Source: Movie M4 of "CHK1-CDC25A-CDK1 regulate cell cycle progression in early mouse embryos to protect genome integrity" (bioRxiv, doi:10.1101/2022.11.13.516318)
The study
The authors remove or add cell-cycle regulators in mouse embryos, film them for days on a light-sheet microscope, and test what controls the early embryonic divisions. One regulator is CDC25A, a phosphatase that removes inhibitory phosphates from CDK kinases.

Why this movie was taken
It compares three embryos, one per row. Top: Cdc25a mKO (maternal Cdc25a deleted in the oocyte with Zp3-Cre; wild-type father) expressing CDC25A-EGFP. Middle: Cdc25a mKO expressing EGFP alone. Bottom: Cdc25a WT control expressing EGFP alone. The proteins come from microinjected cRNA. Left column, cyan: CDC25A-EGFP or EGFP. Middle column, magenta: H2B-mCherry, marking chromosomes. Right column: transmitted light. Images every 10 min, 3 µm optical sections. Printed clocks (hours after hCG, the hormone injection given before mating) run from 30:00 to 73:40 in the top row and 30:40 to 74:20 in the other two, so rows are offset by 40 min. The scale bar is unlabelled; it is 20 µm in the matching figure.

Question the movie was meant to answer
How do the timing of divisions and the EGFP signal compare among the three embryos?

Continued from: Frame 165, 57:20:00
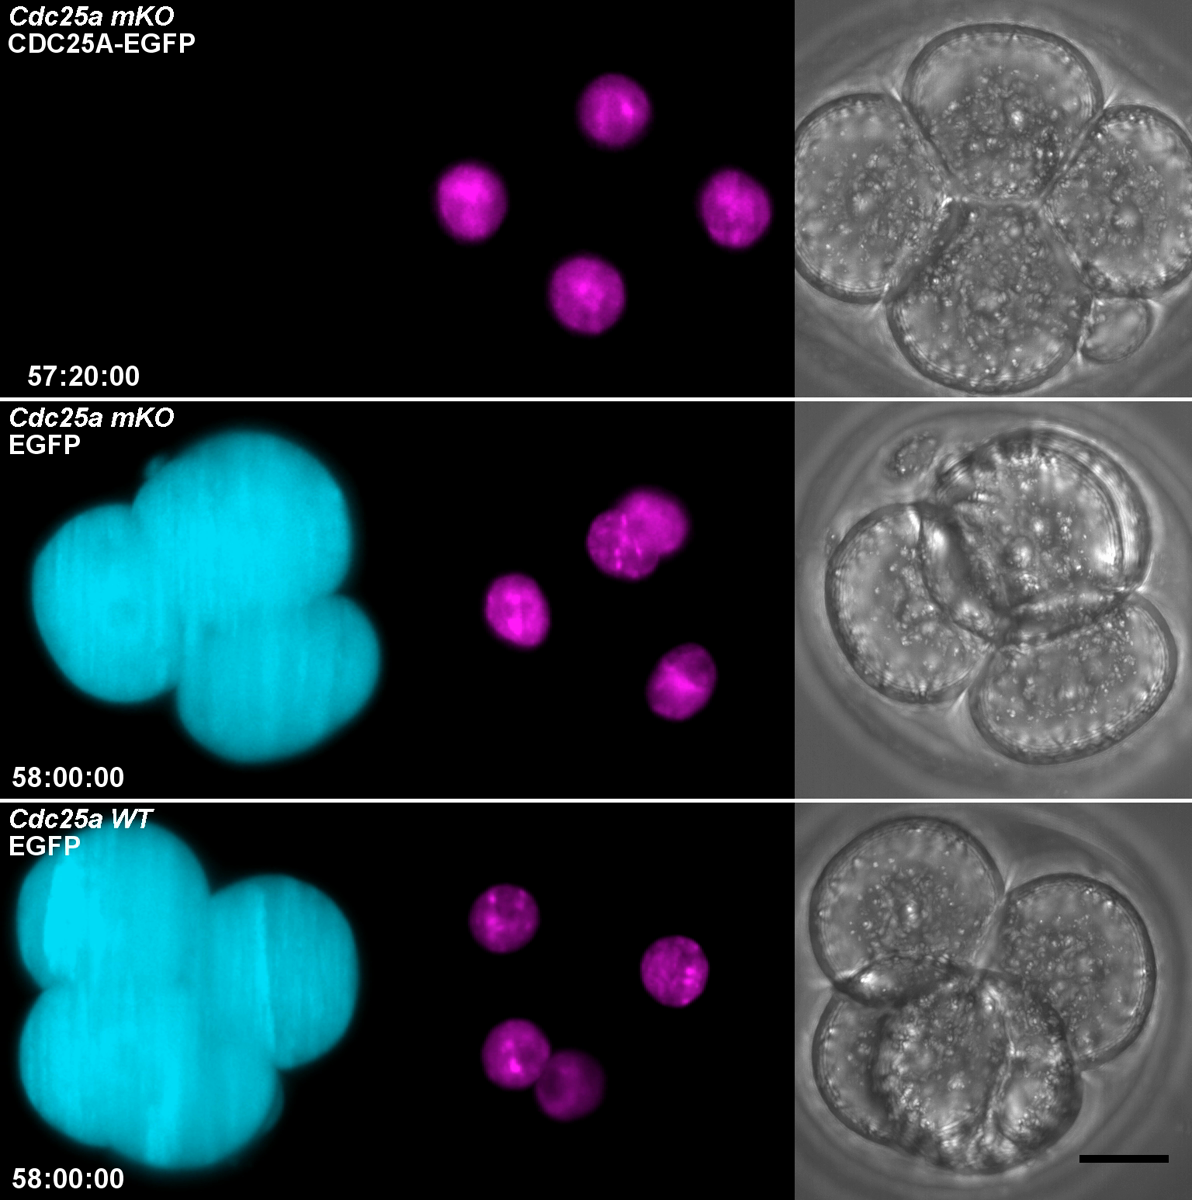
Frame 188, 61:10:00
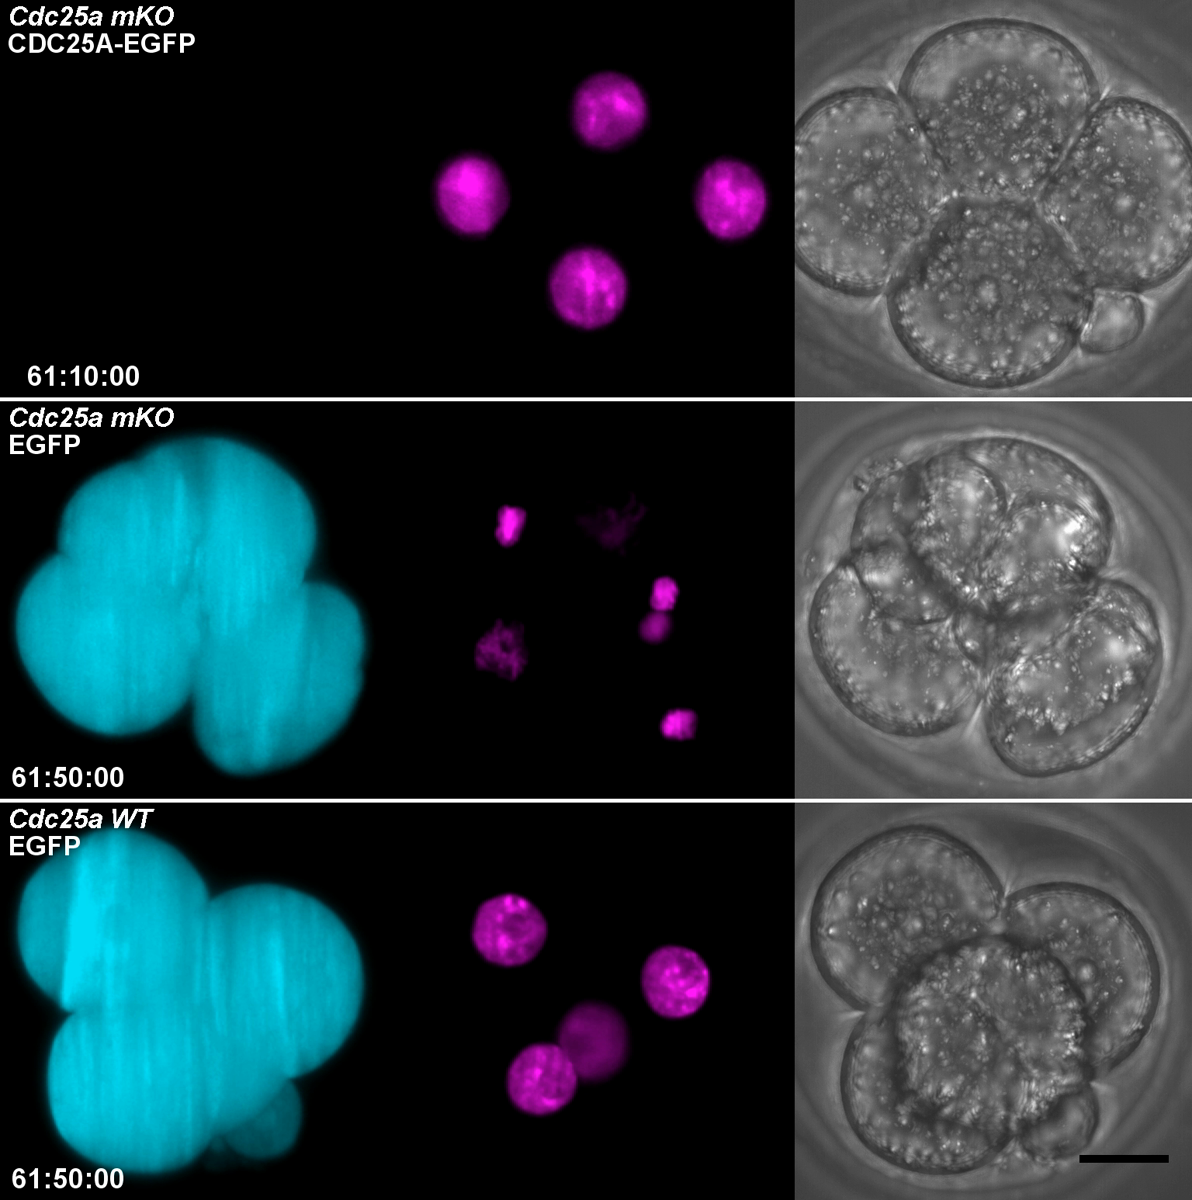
The EGFP-only mKO embryo is the first to enter the third mitosis, so lacking maternal CDC25A does not hold it back at the four-cell stage. All four of its nuclei are still interphase at 60:30. By 61:10 two blastomeres have condensed, thread-like chromosomes; one segregates by 61:40 and the other by 61:50, giving four compact sets in cells that are cleaving or have just cleaved. The other two now hold condensing chromatin tangles, in late prophase or prometaphase, whose dimness probably reflects display scaling against the compact sets.

The first cell takes about 40 minutes from condensed chromosomes to segregation, and second to third anaphase takes about 8.5–9 h, shorter than the 10–12 h I quoted. CDK1 has evidently been activated without maternal CDC25A, presumably by CDC25B or paternally encoded CDC25A.

The CDC25A-EGFP mKO and WT embryos remain in interphase, with decondensed, patchy nuclei. Cells of both have already waited over 9 h since second anaphase, although WT's late sisters have had only about 8 h. CDC25A-EGFP remains undetectable.

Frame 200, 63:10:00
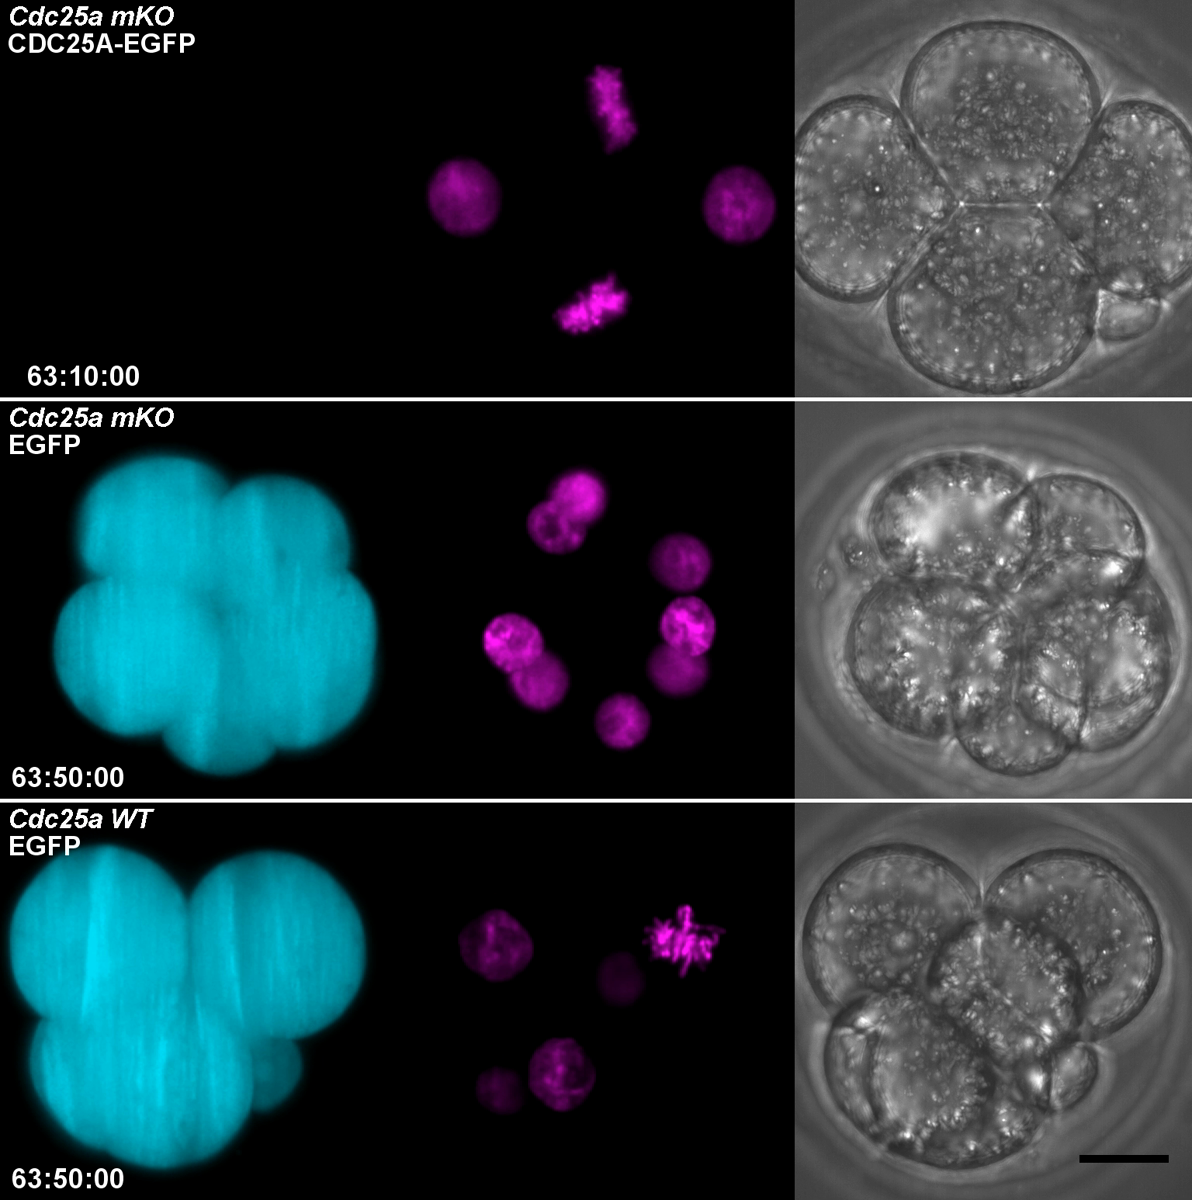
The EGFP-only mKO embryo completes its third division to eight cells, while the other two embryos are only part-way through theirs. Of its two later blastomeres, one separates its chromosomes by 62:30 and the last holds a plate-like array until separating by 63:00. By 63:50 all eight nuclei are round and decondensing.

In WT, one blastomere condenses around 62:30, segregates by 63:10 and by 63:50 has small daughter nuclei. A second goes from intact nucleus to prometaphase between 63:30 and 63:50; the other two keep uneven chromatin in intact nuclei, in late G2 or early prophase. In the CDC25A-EGFP mKO, two blastomeres condense by 62:50 and reach near-edge-on metaphase plates by 63:10; two remain in interphase.

Second to third anaphase takes about 8.5–10 h in the EGFP-only mKO and nearly 11 h in the first WT cell, but already over 11 h in the CDC25A-EGFP mKO. Maternal loss therefore brings no obvious delay here. Without detectable fusion protein, the slower embryo probably reflects embryo variation or an earlier effect, not current CDC25A-EGFP activity.

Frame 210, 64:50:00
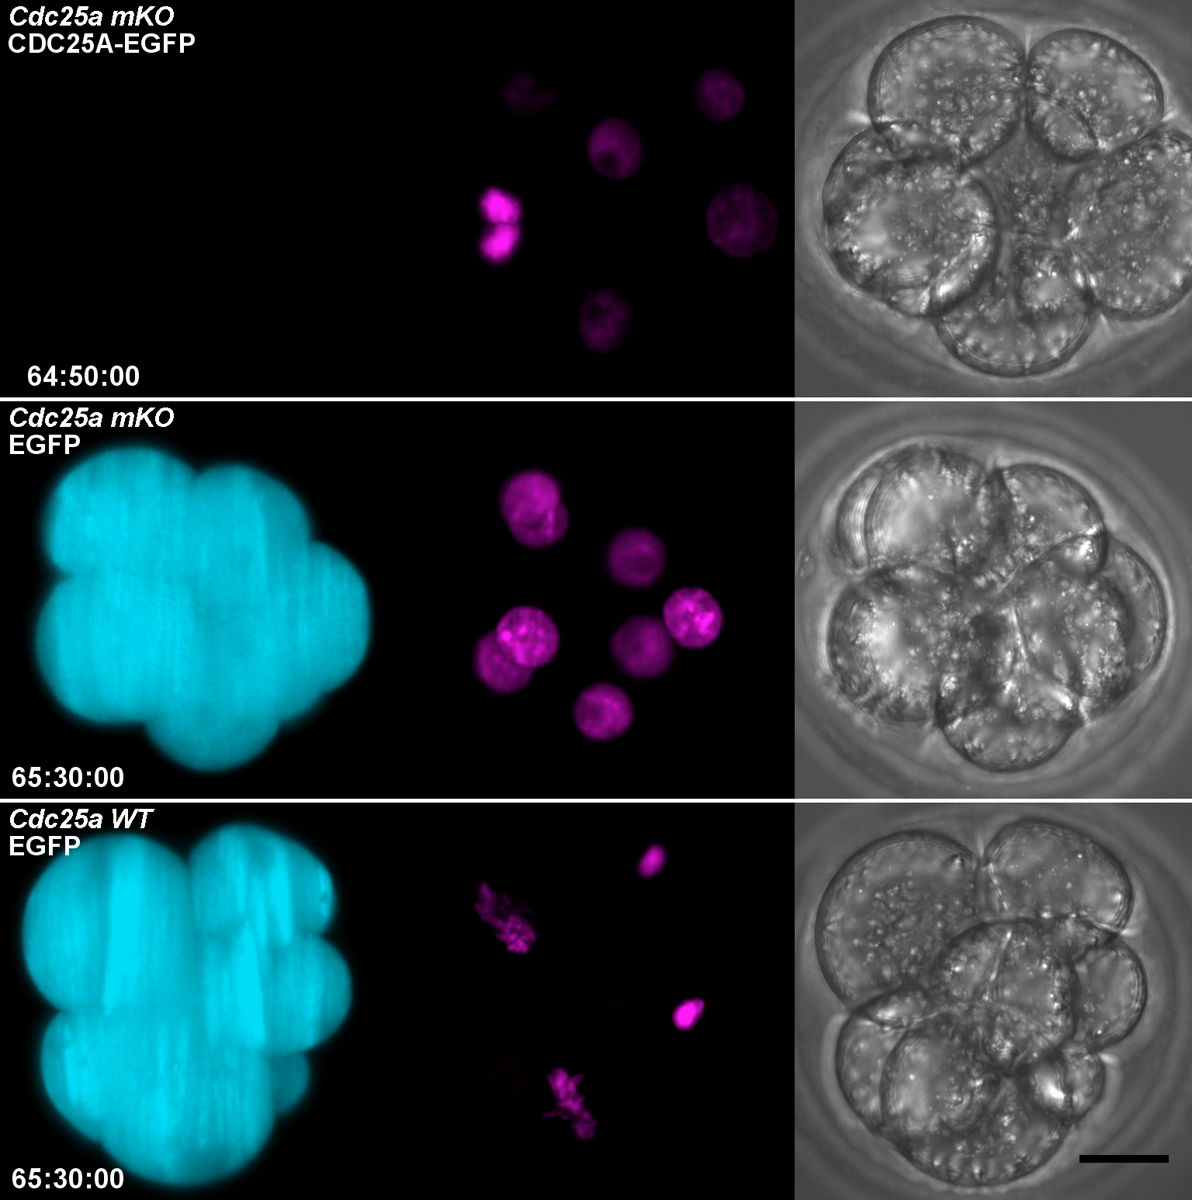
The third division nears completion in the CDC25A-EGFP mKO and proceeds one blastomere at a time in WT. In the CDC25A-EGFP mKO, both metaphase cells separate their chromosomes by 63:30 and 63:40 and cleave. A third blastomere goes from intact nucleus to condensed chromosomes by 64:00 and segregates by 64:40; the fourth stays in interphase. Second to third anaphase is thus about 12–13 h here, longer for the last cell. No CDC25A-EGFP returns.

In WT, the prometaphase blastomere still has unseparated chromosomes at 65:10, segregates by 65:20 and has cleaved by 65:30. That is about 90 minutes after condensation, against roughly 40 in the CDC25A-EGFP mKO cells, probably because the spindle checkpoint held it. Another condenses by 64:50 and the last by 65:20, after more than an hour of patchy, probably prophase or late-G2 chromatin. This second WT cell took nearly 13 h from its second anaphase and the last two have already had more than 11.5 h, overlapping the CDC25A-EGFP mKO, so that embryo does not look distinctly slow.

The EGFP-only mKO rests in eight-cell interphase, ahead of both, so maternal CDC25A loss again causes no visible delay.

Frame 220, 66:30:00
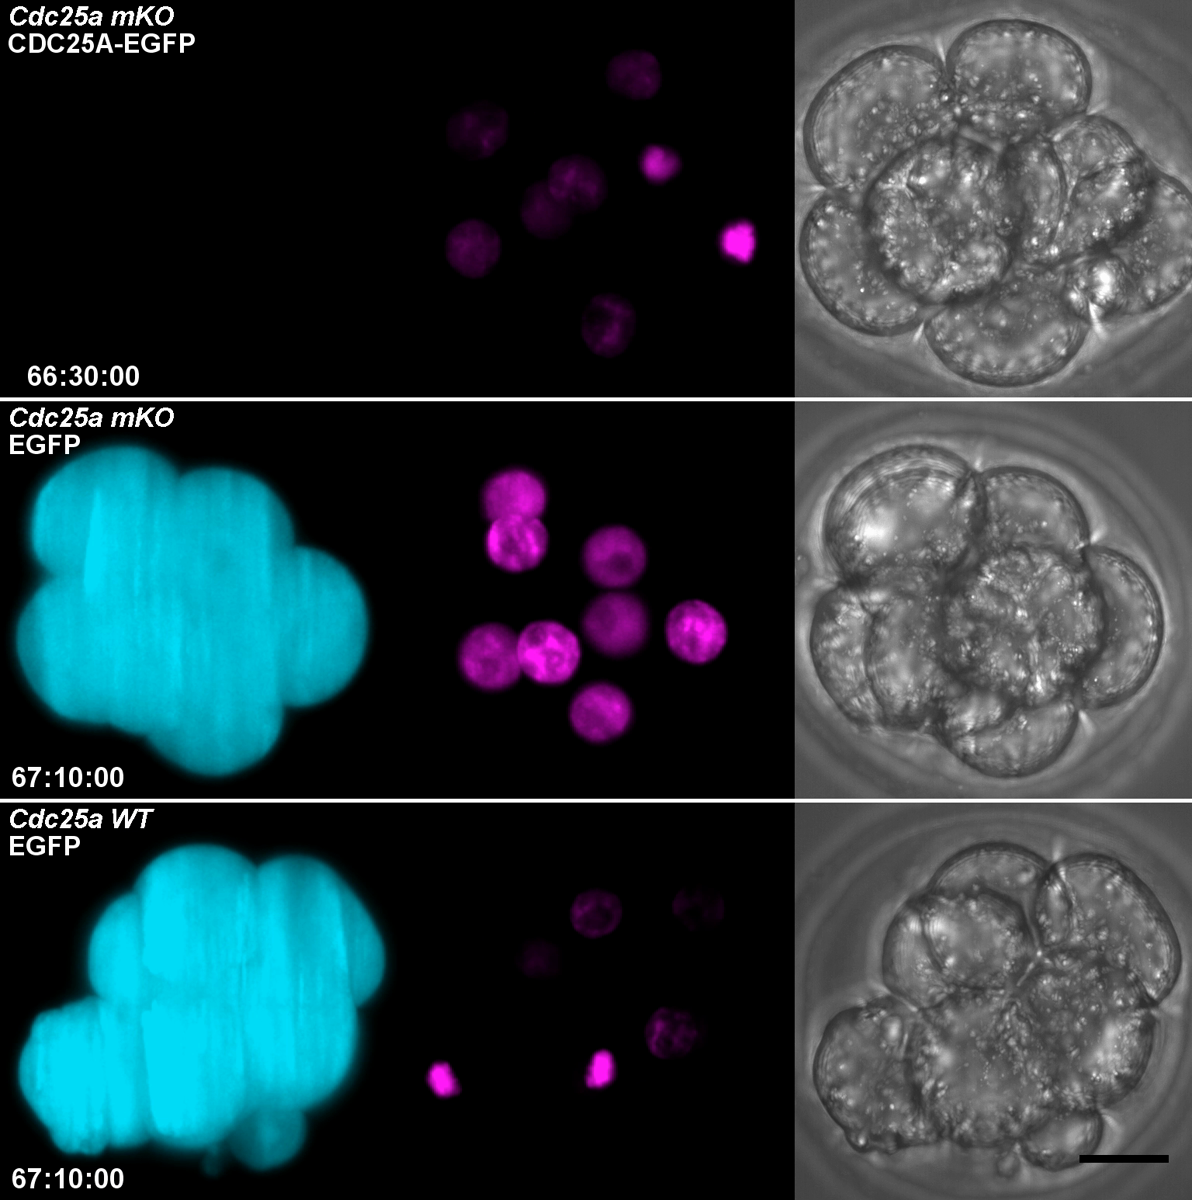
All three embryos have now finished the third division, so losing maternal CDC25A did not prevent the eight-cell stage. In the CDC25A-EGFP mKO, the last four-cell nucleus still looks like interphase at 65:20, turns patchy in probable prophase by 65:40, condenses fully by 65:50 and has separated into two compact sets by 66:30. It did so without detectable CDC25A-EGFP, so CDK1 was presumably activated by CDC25B or paternally encoded CDC25A.

In WT, one of the two condensed blastomeres segregates by 66:20 and reforms nuclei by 66:40. The other stays condensed until 66:50, separates by 67:00 and has cleaved by 67:10, about 100 minutes after condensing, perhaps held by the spindle checkpoint. The longest second-to-third anaphase intervals are about 15 h in the CDC25A-EGFP mKO and 13 h in WT, so these cycles overlap and can exceed the 10–12 h I quoted.

The EGFP-only mKO stays in eight-cell interphase, with H2B-bright foci inside smooth nuclei. Its blastomeres keep distinct rounded outlines, so compaction is not yet evident.

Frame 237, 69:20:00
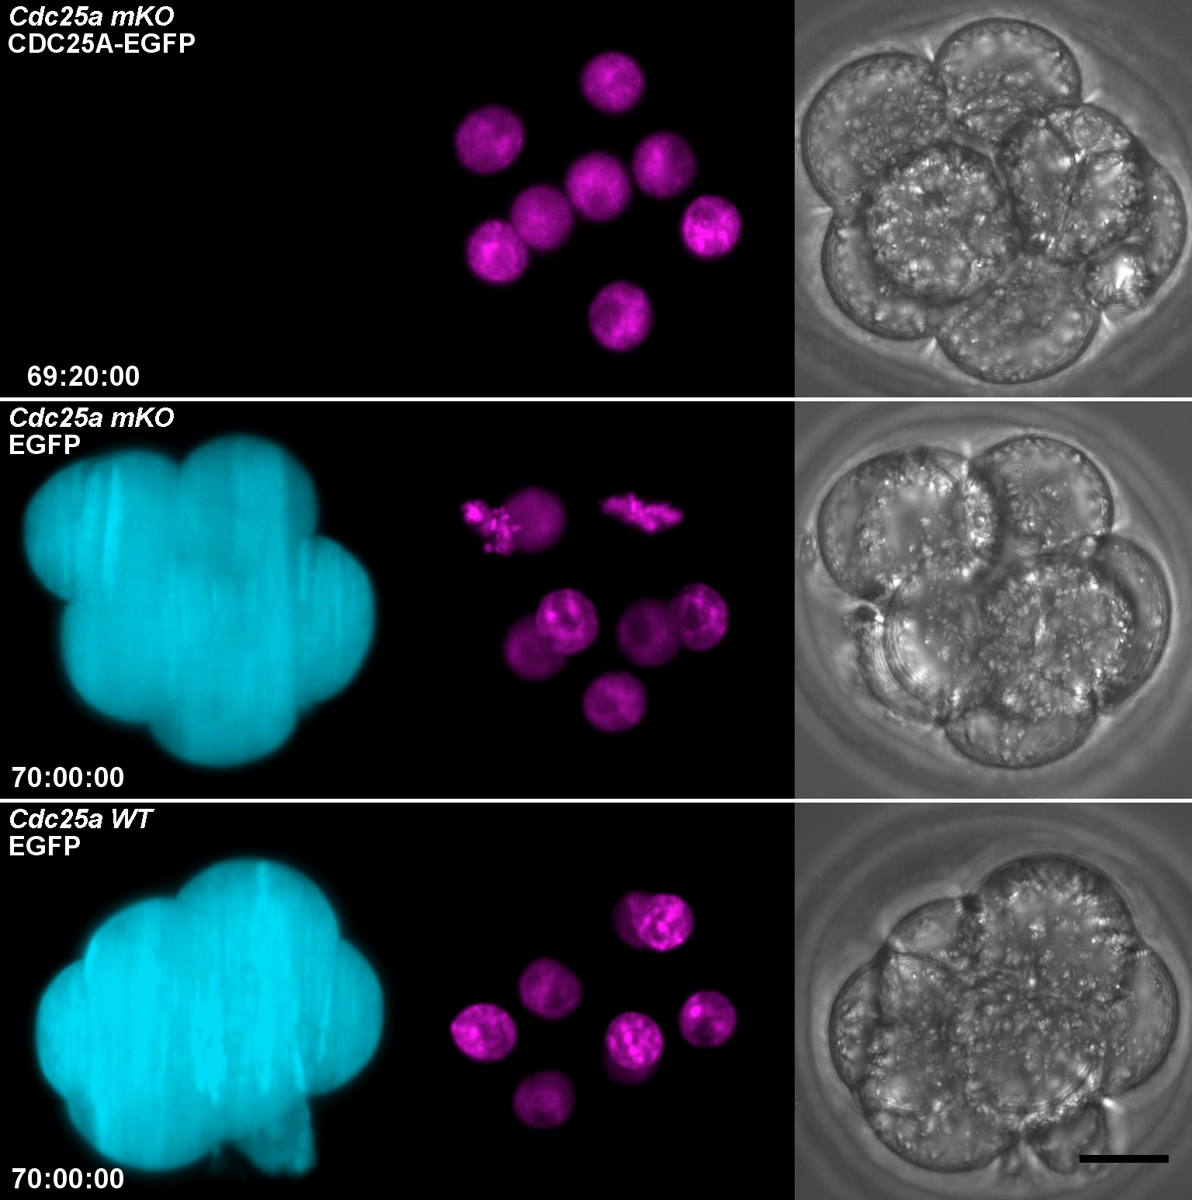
The EGFP-only mKO embryo enters the fourth mitosis first, so maternal CDC25A loss does not block CDK1 activation at the eight-cell stage either. Its nuclei are all interphase at 69:30. One blastomere condenses by 69:40 and a second by 69:50. At 70:00 one has scattered, clumped chromosomes, fitting prometaphase, and the other a ragged, elongated array nearing metaphase; neither has segregated. The other six nuclei are intact. Its earliest third-division cells separated by 61:40, so M phase begins at most about 8 h later.

The other embryos hold eight interphase nuclei each. Their last compact sets had reformed round nuclei by 67:00 in the CDC25A-EGFP mKO and 67:40 in WT, and chromatin then decondensed. Their oldest cells have waited only about 6 and 7 h respectively, so they are not yet late. CDC25A-EGFP remains undetectable.

WT blastomeres bulge less and their boundaries are harder to follow, possibly early compaction through E-cadherin adhesion, although post-mitotic relaxation and turning could contribute.

